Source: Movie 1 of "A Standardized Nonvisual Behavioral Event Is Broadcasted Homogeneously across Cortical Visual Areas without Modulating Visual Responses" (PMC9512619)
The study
The authues use two-photon calcium imaging in awake, head-fixed transgenic mice that passively view visual stimuli and are free to run on a disk. Body-camera videos are used to detect fidgets, brief spontaneous startle-like body movements, and the authors ask how neurons in different visual areas and layers behave around them.

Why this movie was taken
It gives example imaging data around fidgets. Excitatory neurons express the calcium sensor GCaMP6f (greyscale, brighter when calcium rises). Six panels are arranged in three rows and two columns; which mouse line, area, depth or session each panel shows is not stated. Each imaging frame is 400 x 400 µm, although the panels appear wider than tall. Each video is an average over the fidgets of an imaging session, from 3 s before to 6 s after fidget initiation, originally recorded at 30 Hz and played at 2x speed. The caption says fidget initiation is indicated. The first frame is nearly black.

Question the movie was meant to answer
Does the calcium signal in visual cortex change around a fidget, when, in how much of the field, and does the image itself shift?

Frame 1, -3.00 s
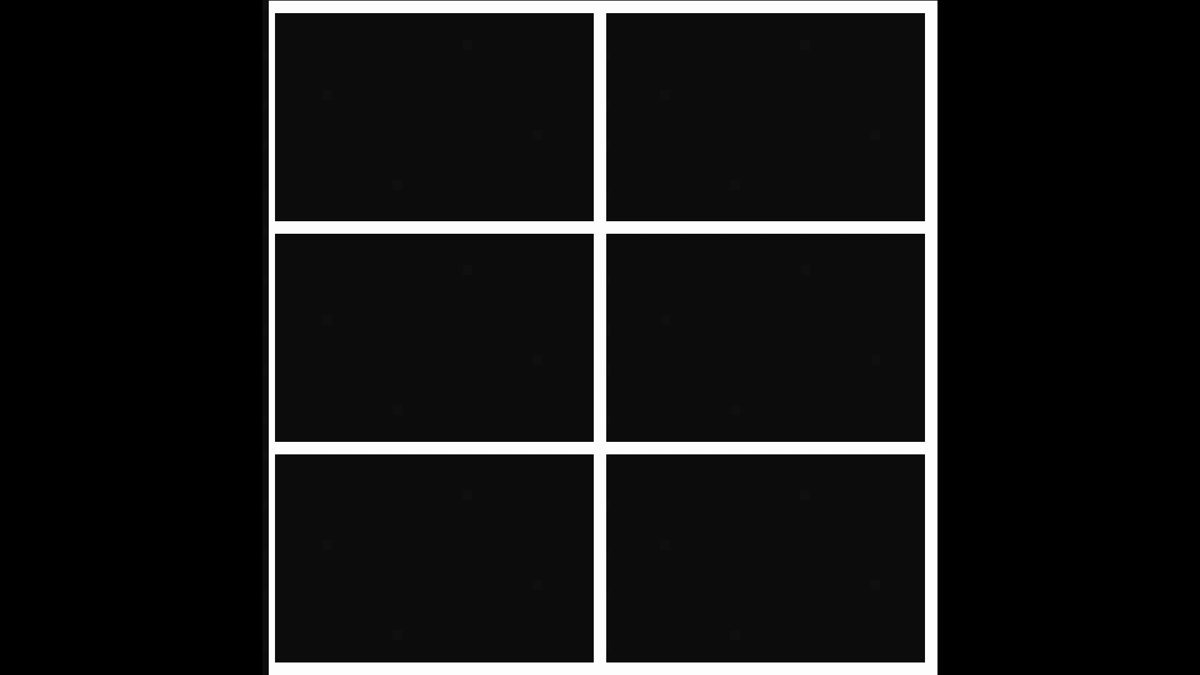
The system is a patch of visual cortex in an awake, head-fixed mouse. Its excitatory pyramidal neurons carry GCaMP6f, a sensor that brightens when it binds calcium. Spikes open voltage-gated calcium channels, so a burst of firing becomes a rise in fluorescence over roughly 50 to 100 ms and a decay over several hundred ms, making the signal a smoothed, delayed report of spiking. Signal between cell bodies comes mostly from dendrites and axons, the neuropil.

These neurons are driven by thalamic and local input, but work in awake mice shows that running and arousal also change their firing, through neuromodulators such as acetylcholine and noradrenaline, local inhibitory cells and motor-related feedback. A fidget, a brief startle-like movement, tests whether a non-visual event also reaches them. Because each panel averages many fidgets, activity locked to movement should survive while unrelated firing averages down. Brain movement could mimic a calcium change, so a shift of the whole image must be told apart from brightening of cells in place.

Three seconds before fidget initiation, no cells or neuropil can be made out in any of the six fields. Such uniform darkness is probably a blank opening frame rather than silent cortex, since resting GCaMP6f normally gives some fluorescence, so baseline activity cannot yet be judged.

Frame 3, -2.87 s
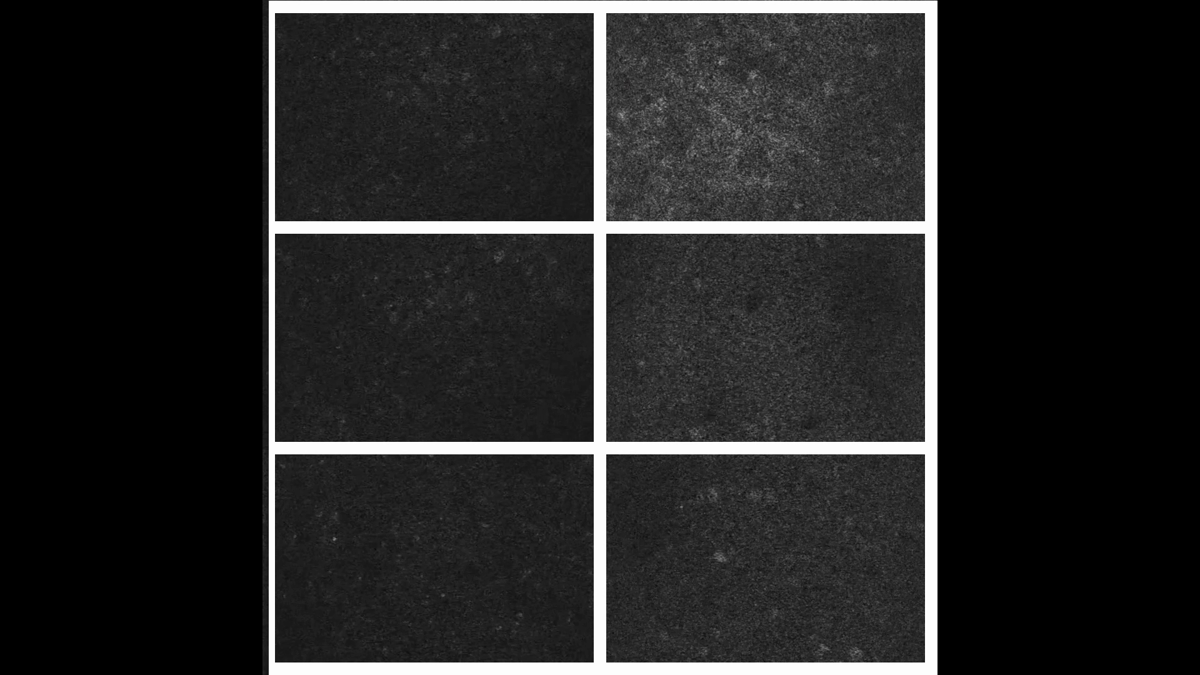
The cortex is at rest, nearly 3 s before the fidget, and its pyramidal neurons now show baseline GCaMP6f fluorescence. All six fields appeared together within 0.13 s, which supports the earlier reading of a blank opening frame; this is not a burst of firing.

Most of each field is dim, grainy neuropil, with a scattering of brighter spots the size of cell bodies. Those cells probably hold more sensor or more resting calcium, or fire often enough to stay bright in the average; one frame cannot separate these. The upper right field has the strongest diffuse signal, but expression, depth, laser power or display scaling could explain that as well as activity. A dark round gap in the field below it is probably a blood vessel, which carries no sensor.

The upper two left fields share a similar pattern of bright cells, so they may be the same tissue in different sessions. These cells and gaps serve as landmarks for judging later shifts.

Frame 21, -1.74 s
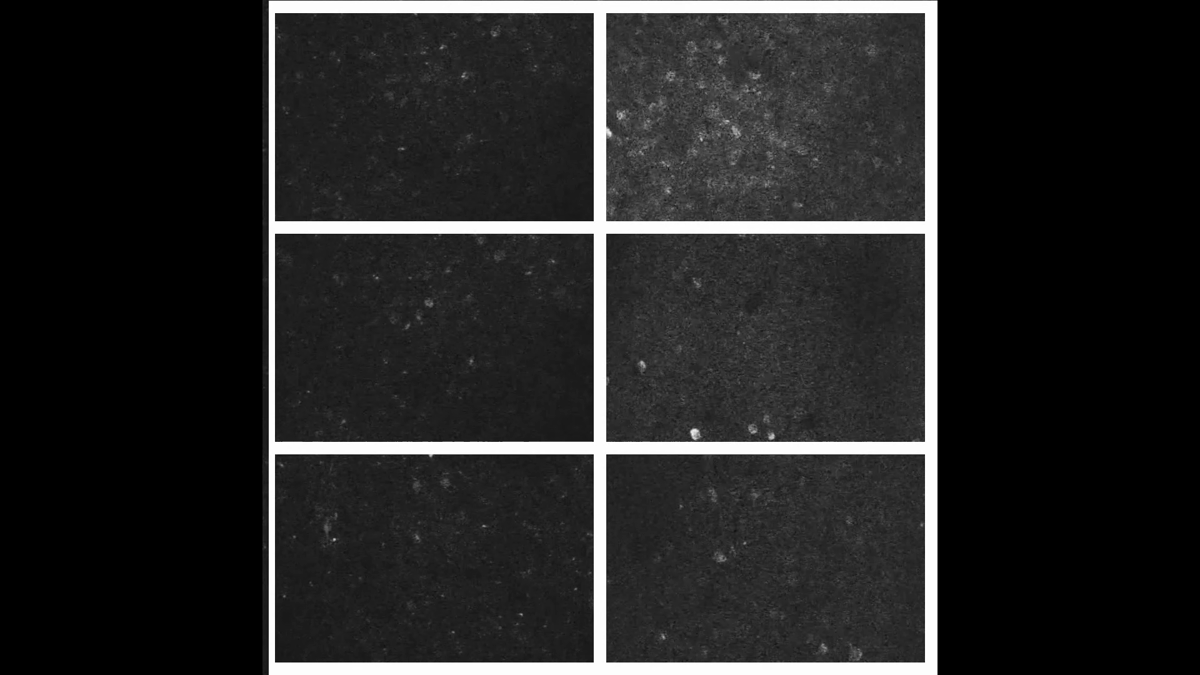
The cortex is still well before the fidget, and a few pyramidal neurons show their own calcium changes while the surrounding neuropil does not rise with them. In the middle right field, several cells near the lower edge brighten from about -2.5 s and stay bright through -1.74 s. In the field below, one cell peaks around -2.5 to -2.3 s and then fades, a time course consistent with a short burst of spikes followed by GCaMP6f decay. With no common onset, this looks like ongoing or visually driven firing, probably large events from a few trials that averaging did not remove.

Many cells in the upper right field now appear as rings, as expected when the sensor fills the cytoplasm but is kept out of the nucleus. Part of this sharpening may be video compression recovering after the blank frame, so it cannot all be read as activity. The vessel-like gap and landmark cells hold their places, so tissue movement does not explain the brightening.

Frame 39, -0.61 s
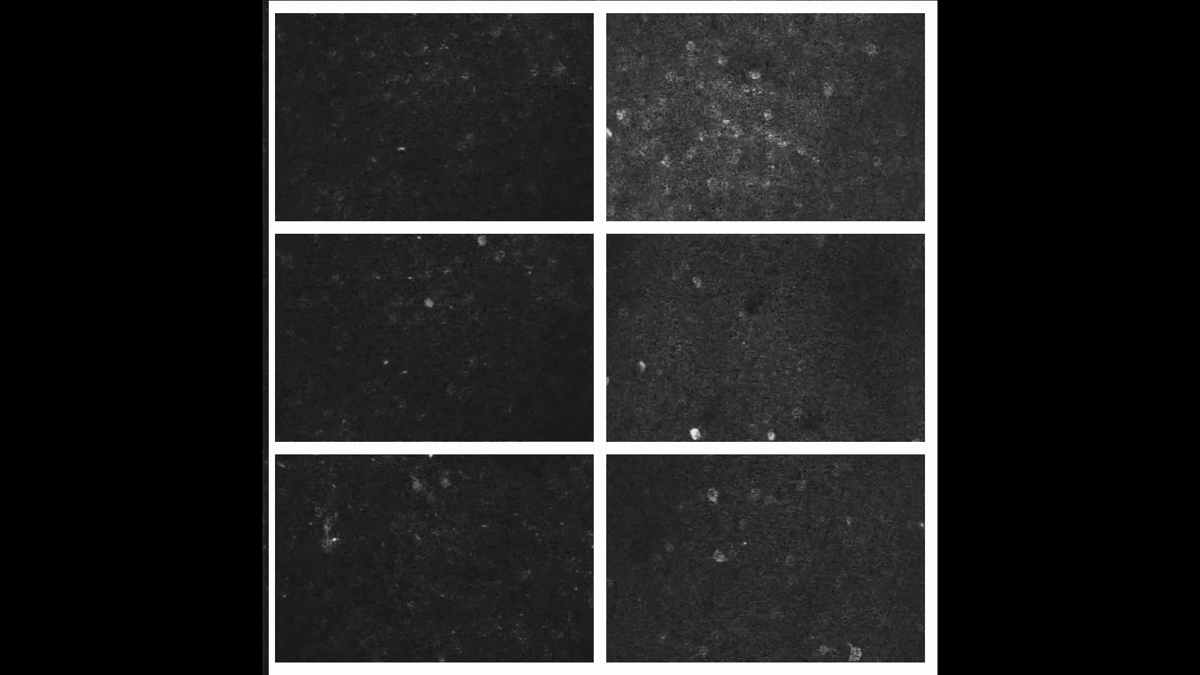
The cortex remains in its pre-fidget state, with individual pyramidal neurons rising and falling on their own schedules and no shared build-up. In the middle left field, two cells brighten from about -1.7 to -1.2 s and stay bright. In the field to its right, one of the cells near the lower edge fades by -0.80 s. In the lower right field, an upper cell grows into a clear ring by -0.61 s, and in the lower left two cells near the top edge brighten slowly and steadily. These staggered changes probably reflect local or visually driven firing left in the average.

The brightest cell at the middle right field's lower edge barely fades. GCaMP6f would decay well within this interval, so the cell is either firing repeatedly or carries unusually high sensor, and its brightness alone does not show activity.

Neuropil is flat in nearly every field. Between the first and second halves of this baseline, only a few per cent of each field brightens and about as much dims, so there is no sign of widespread anticipation. This flat period is the reference for the fidget. The vessel-like gap holds its place, arguging against a tissue shift.

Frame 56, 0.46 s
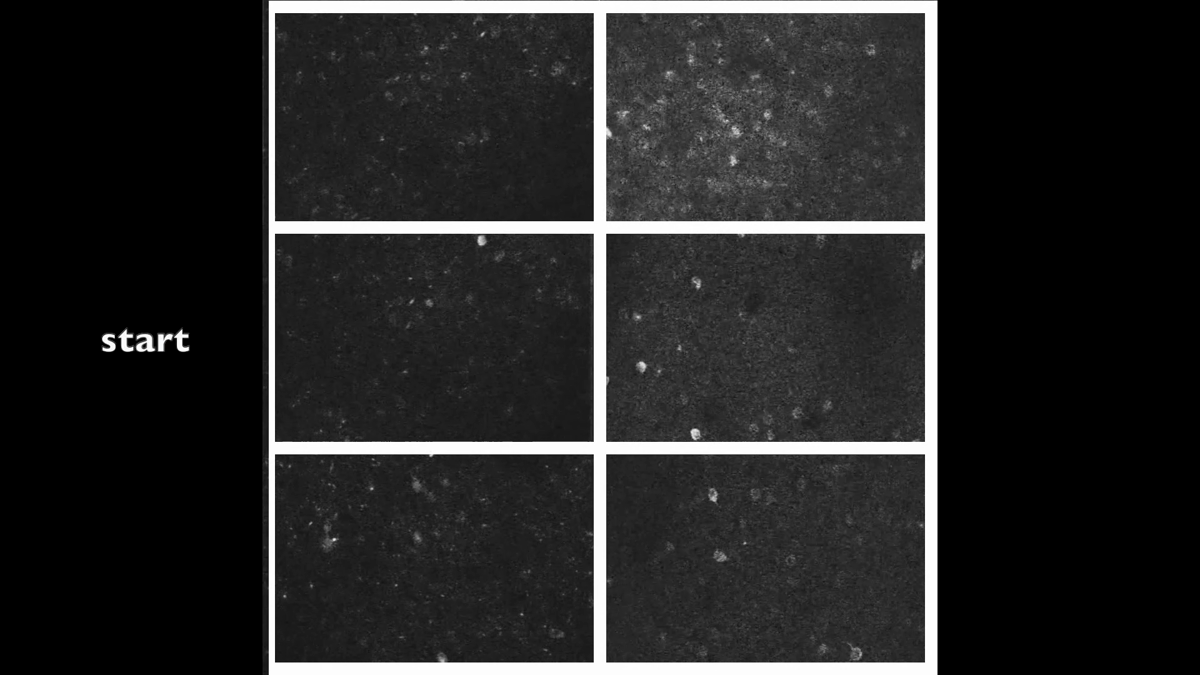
Around fidget initiation the visual cortex begins a shared rise in activity, at first faint and carried by scattered pyramidal neurons. In five of the six fields the average calcium signal leaves its flat baseline within about 0.3 s of initiation; the lower right barely changes. By 0.3-0.5 s roughly a third of the upper left field and a quarter of the upper right has brightened, and very little has dimmed. The neuropil has begun a small rise in the upper left and lower left.

Single cells show it best. In the upper left and lower left, cells and small bright points, perhaps dendrites or axons, emerge between 0.08 and 0.46 s. The middle left field's top-edge cell brightens strongly while a more central cell fades.

This delay fits new firing reported through GCaMP6f's lag, probably from arousal or motor-related input. A few cells lead: several in the middle right brighten by -0.23 s, and some of them fade again by 0.46 s. These may be ongoing activity or movement beginning before it was detected; the label fades in gradually, so it cannot settle the order.

The vessel-like gap and landmark cells stay in place, so a sideways shift does not explain the new signals.

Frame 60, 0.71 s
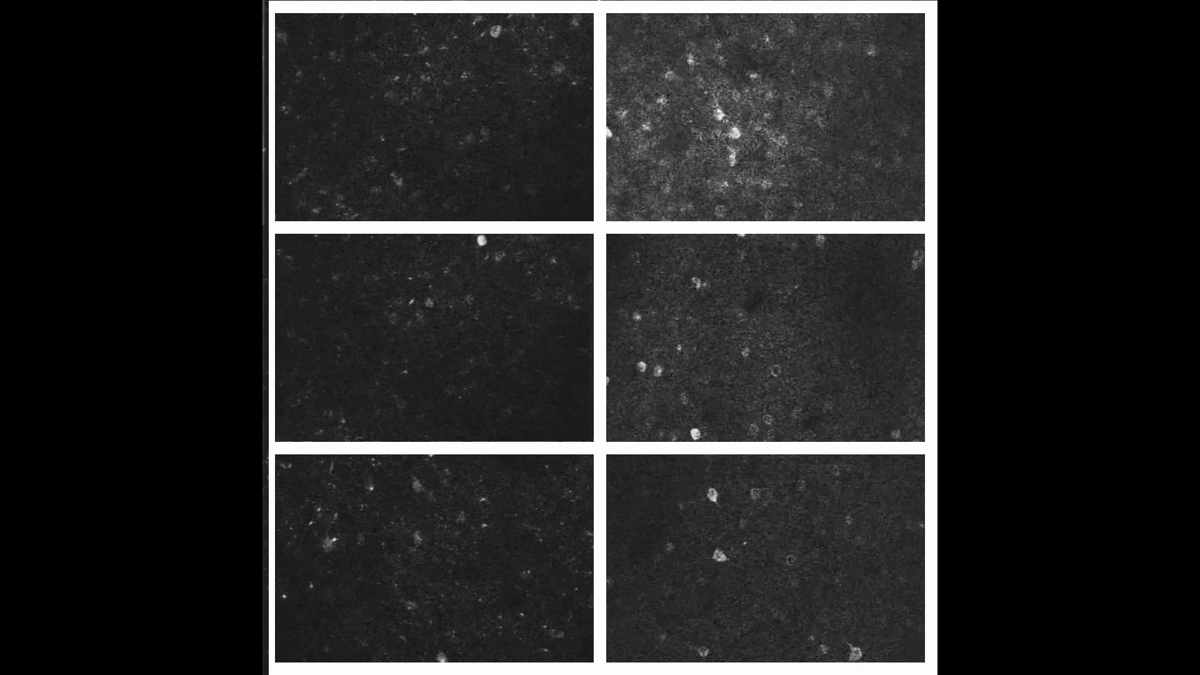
Half a second or so after fidget initiation the rise spreads through the tissue, and individual pyramidal neurons join it at different moments. By 0.5-0.75 s between a third and a half of the area is brighter than before the fidget in the upper left, upper right, middle right and lower left; the middle left lags at under a fifth, and the lower right stays near its baseline. Neuropil, too, is now slightly brighter in those four leading fields, as expected if many dendrites and axons are active, although light from out-of-focus cells could contribute.

In the upper left field, a neuron near the top edge emerges by 0.65 s and becomes a clear ring by 0.71 s, while another, lower down, grows from about 0.59 s. In the upper right, a central cluster strengthens from 0.59 s. In the middle right, one cell brightens beside an already bright neighbour and a new ring appears near the centre.

These fast rises fit fresh spiking, probably from arousal or motor-related input reaching cells with differing delays. A minority fade: two near the middle right's lower edge dim, so their firing has probably slowed. Landmarks stay put, which argues against tissue movement as the cause.

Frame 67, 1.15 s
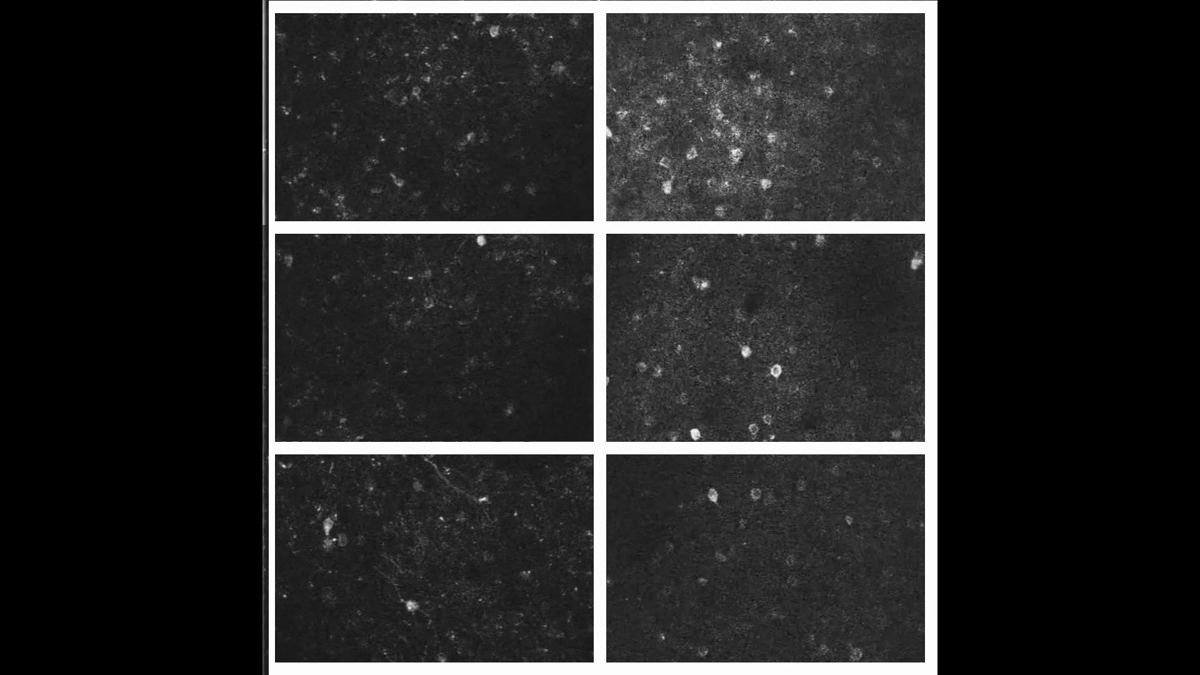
Around one second after fidget initiation the cortex is in the steepest part of a population-wide activation. In the upper left, upper right, middle right and lower left, about 60% of the area is now brighter than before the fidget and almost none is dimmer. Most responding cells reach half of their rise between about 0.8 and 1.5 s. Neuropil brightens with them, weakly but clearly.

On top of this rise, firing differs from cell to cell. In the middle right, two central cells brighten strongly from about 0.84-0.90 s while the pair near the left edge fades. In the upper right, the central cluster weakens as cells below and beside it emerge. The lower right shows no population rise: its central cell dims while the upper cell stays bright, so the response depends on the tissue imaged.

In the lower left, calcium also rises in neurites. A fine process leading to the brightening lower cell and another near the top edge become traceable by about 0.90 s. These are probably dendrites, though axons are possible.

A broad rise of this kind fits arousal or motor-related input. In other recordings, body twitches were followed by pupil dilation peaking about half a second later (PMC13326863), but neither pupil nor running is shown here.

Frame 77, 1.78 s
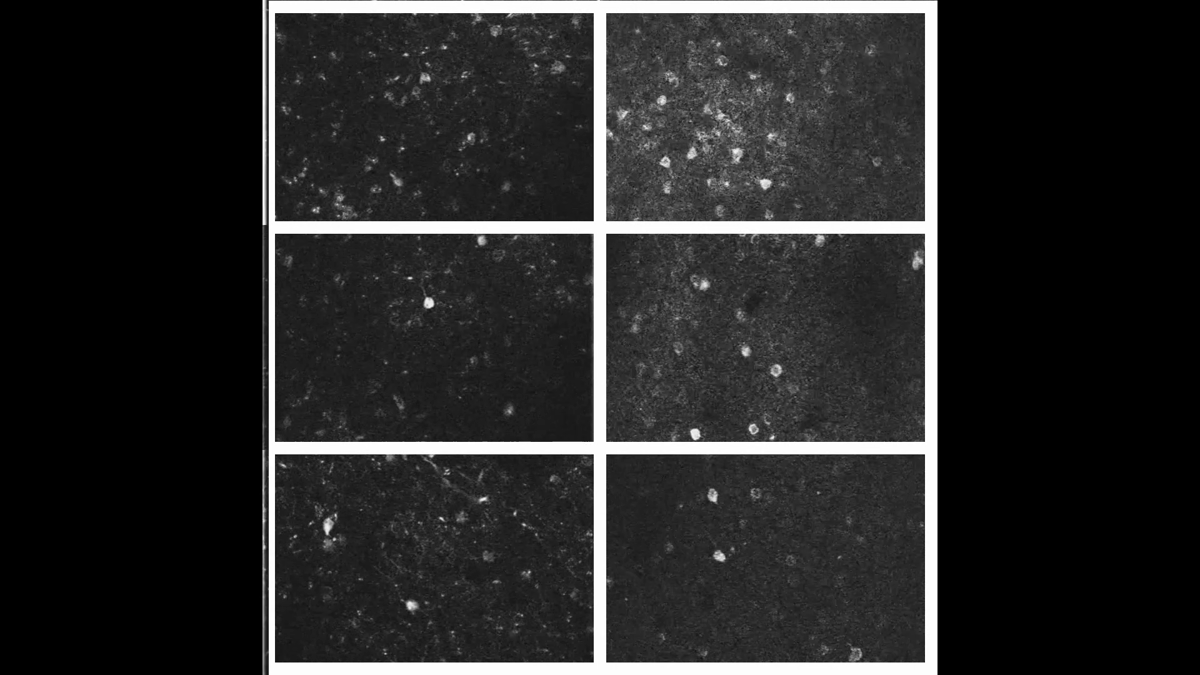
Between one and two seconds after fidget initiation the population response approaches its plateau, with most of the tissue still brightening and some neurons joining strongly. About two thirds to three quarters of the area is now above baseline in the upper left, upper right, middle right and lower left. The middle left, which had lagged, has risen over about 40%. The lower right still shows only a few active cells. Neuropil is above its pre-fidget level everywhere except the lower right.

In the middle left field, the central neuron that was bright before the fidget and had faded to a ring by 1.15 s brightens again from about 1.28 s and looks filled by 1.47 s. A thin process running from it, probably a dendrite, lights up too, suggesting spikes that also admit calcium along the neurite. The filled look probably reflects out-of-focus cytoplasm or display saturation rather than sensor entering the nucleus. In the lower right, the central cell climbs again from about 1.3 s.

Onsets this late exceed GCaMP6f's lag, so a brief command at initiation is not enough. Lasting arousal, continued movement or visual drive could keep recruiting cells. Landmarks stay put.

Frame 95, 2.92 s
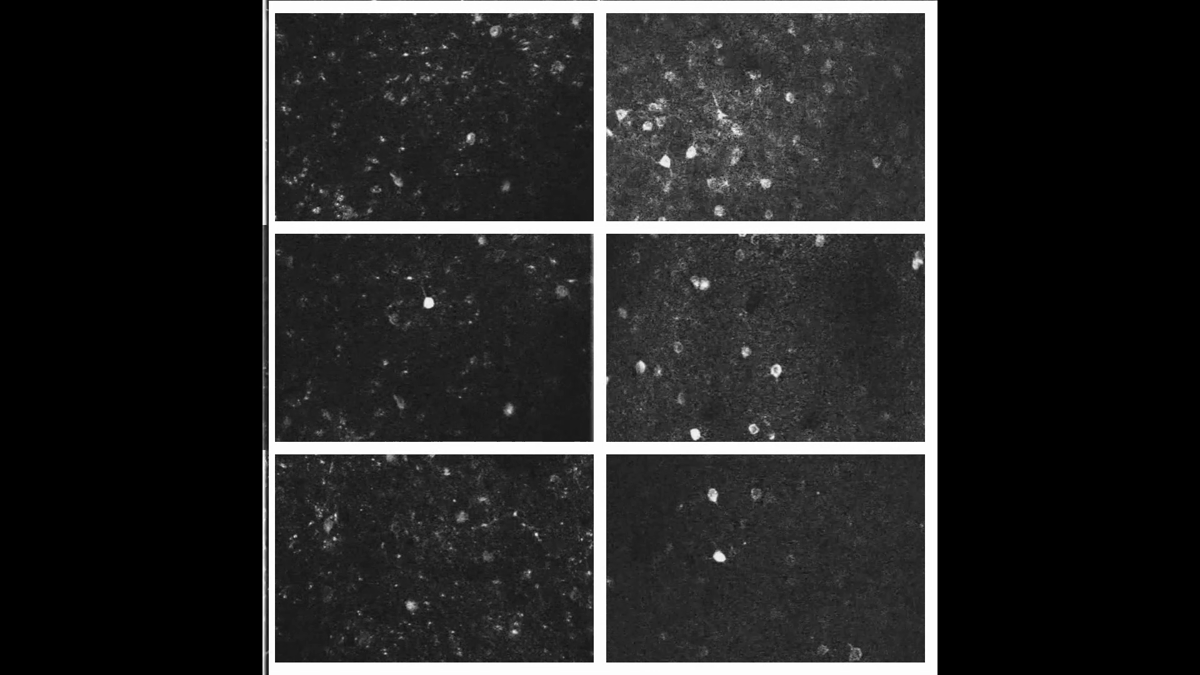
Two to three seconds after fidget initiation the cortex holds a raised level of activity rather than returning to baseline. The average signal peaks near 1.9 s in the upper left and middle right, and is at or still nearing its highest level in the upper right, middle left and lower left. The lower right still lacks a general rise. Since GCaMP6f decays within several hundred milliseconds, a plateau this long needs continued spiking, though averaging over fidgets could blend shorter bouts with different delays.

Within the plateau, neurons still vary. In the middle right field, a cell toward the left edge, bright around the fidget and quiet by 1.6 s, brightens again from about 1.97 s, while a ring-shaped cell right of centre dims until 2.35 s and then recovers, which suggests second bouts of spikes. The strongest cells in the middle left and lower right reach the top of the display range, so their true course is hidden. In the upper right, a central neuron and its thin upward process become distinct from about 2.54 s, so calcium probably rises in a dendrite as well as the soma. In the lower left, the process near the top edge and the brightest cells fade even though most of that field stays raised.

Lingering arousal, continued movement such as running, or visual drive could sustain this. The vessel-like gap stays put.

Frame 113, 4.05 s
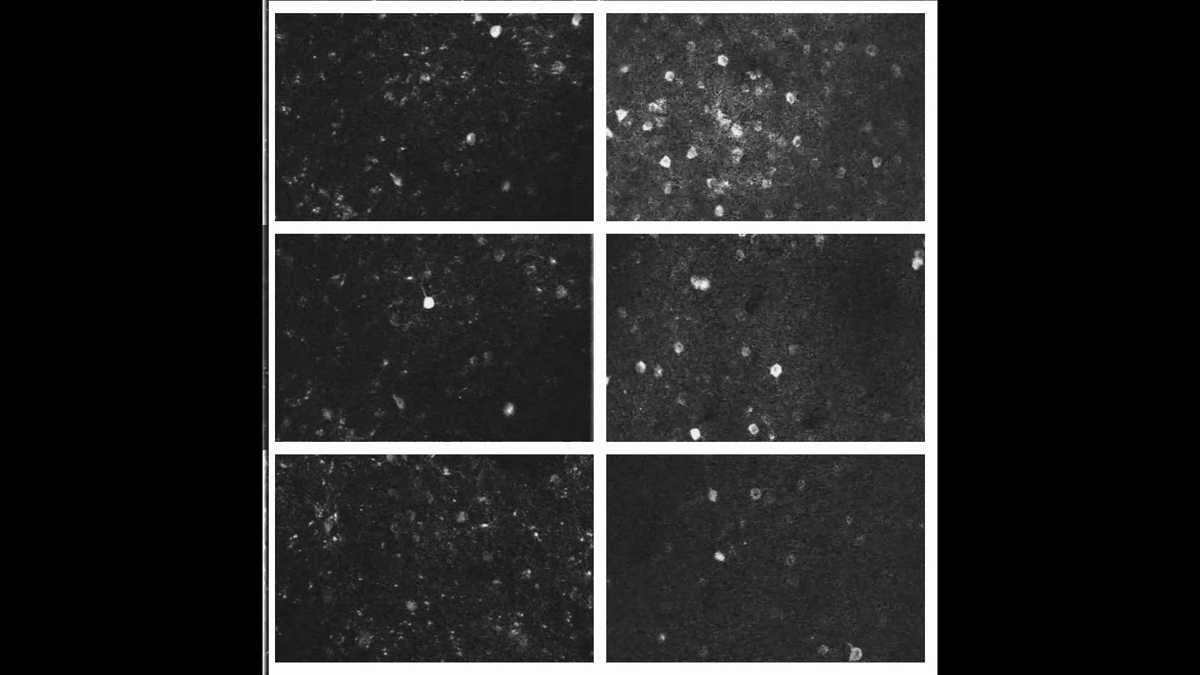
Three to four seconds after fidget initiation the raised activity persists across five fields, easing slightly in the upper left while holding in the others. More than half the area remains above its pre-fidget level in the upper left, upper right, middle right and lower left, and neuropil is still slightly raised there.

The strongest late responders diverge. In the lower right field, which shows no general response, the central cell and its upper neighbour stay bright until about 3.8 s and then begin to fall by 4.05 s, as expected when repeated firing ends and GCaMP6f unbinds calcium. The middle left cell and its process stay bright, so that neuron has probably kept firing, though saturation hides its true course.

In the upper left, the neuron near the top edge, first recruited at about 0.7 s, goes from a ring to strongly bright by about 3.3-3.5 s. In the upper right, one upper cell rises by 3.3 s and another from about 3.8 s. The central neuron there gains a second traceable process at about 3.7-3.9 s, probably another dendrite admitting calcium.

Fresh onsets this late make direct drive by the fidget's start less likely than lingering arousal, running or visual input. Landmarks hold their places.

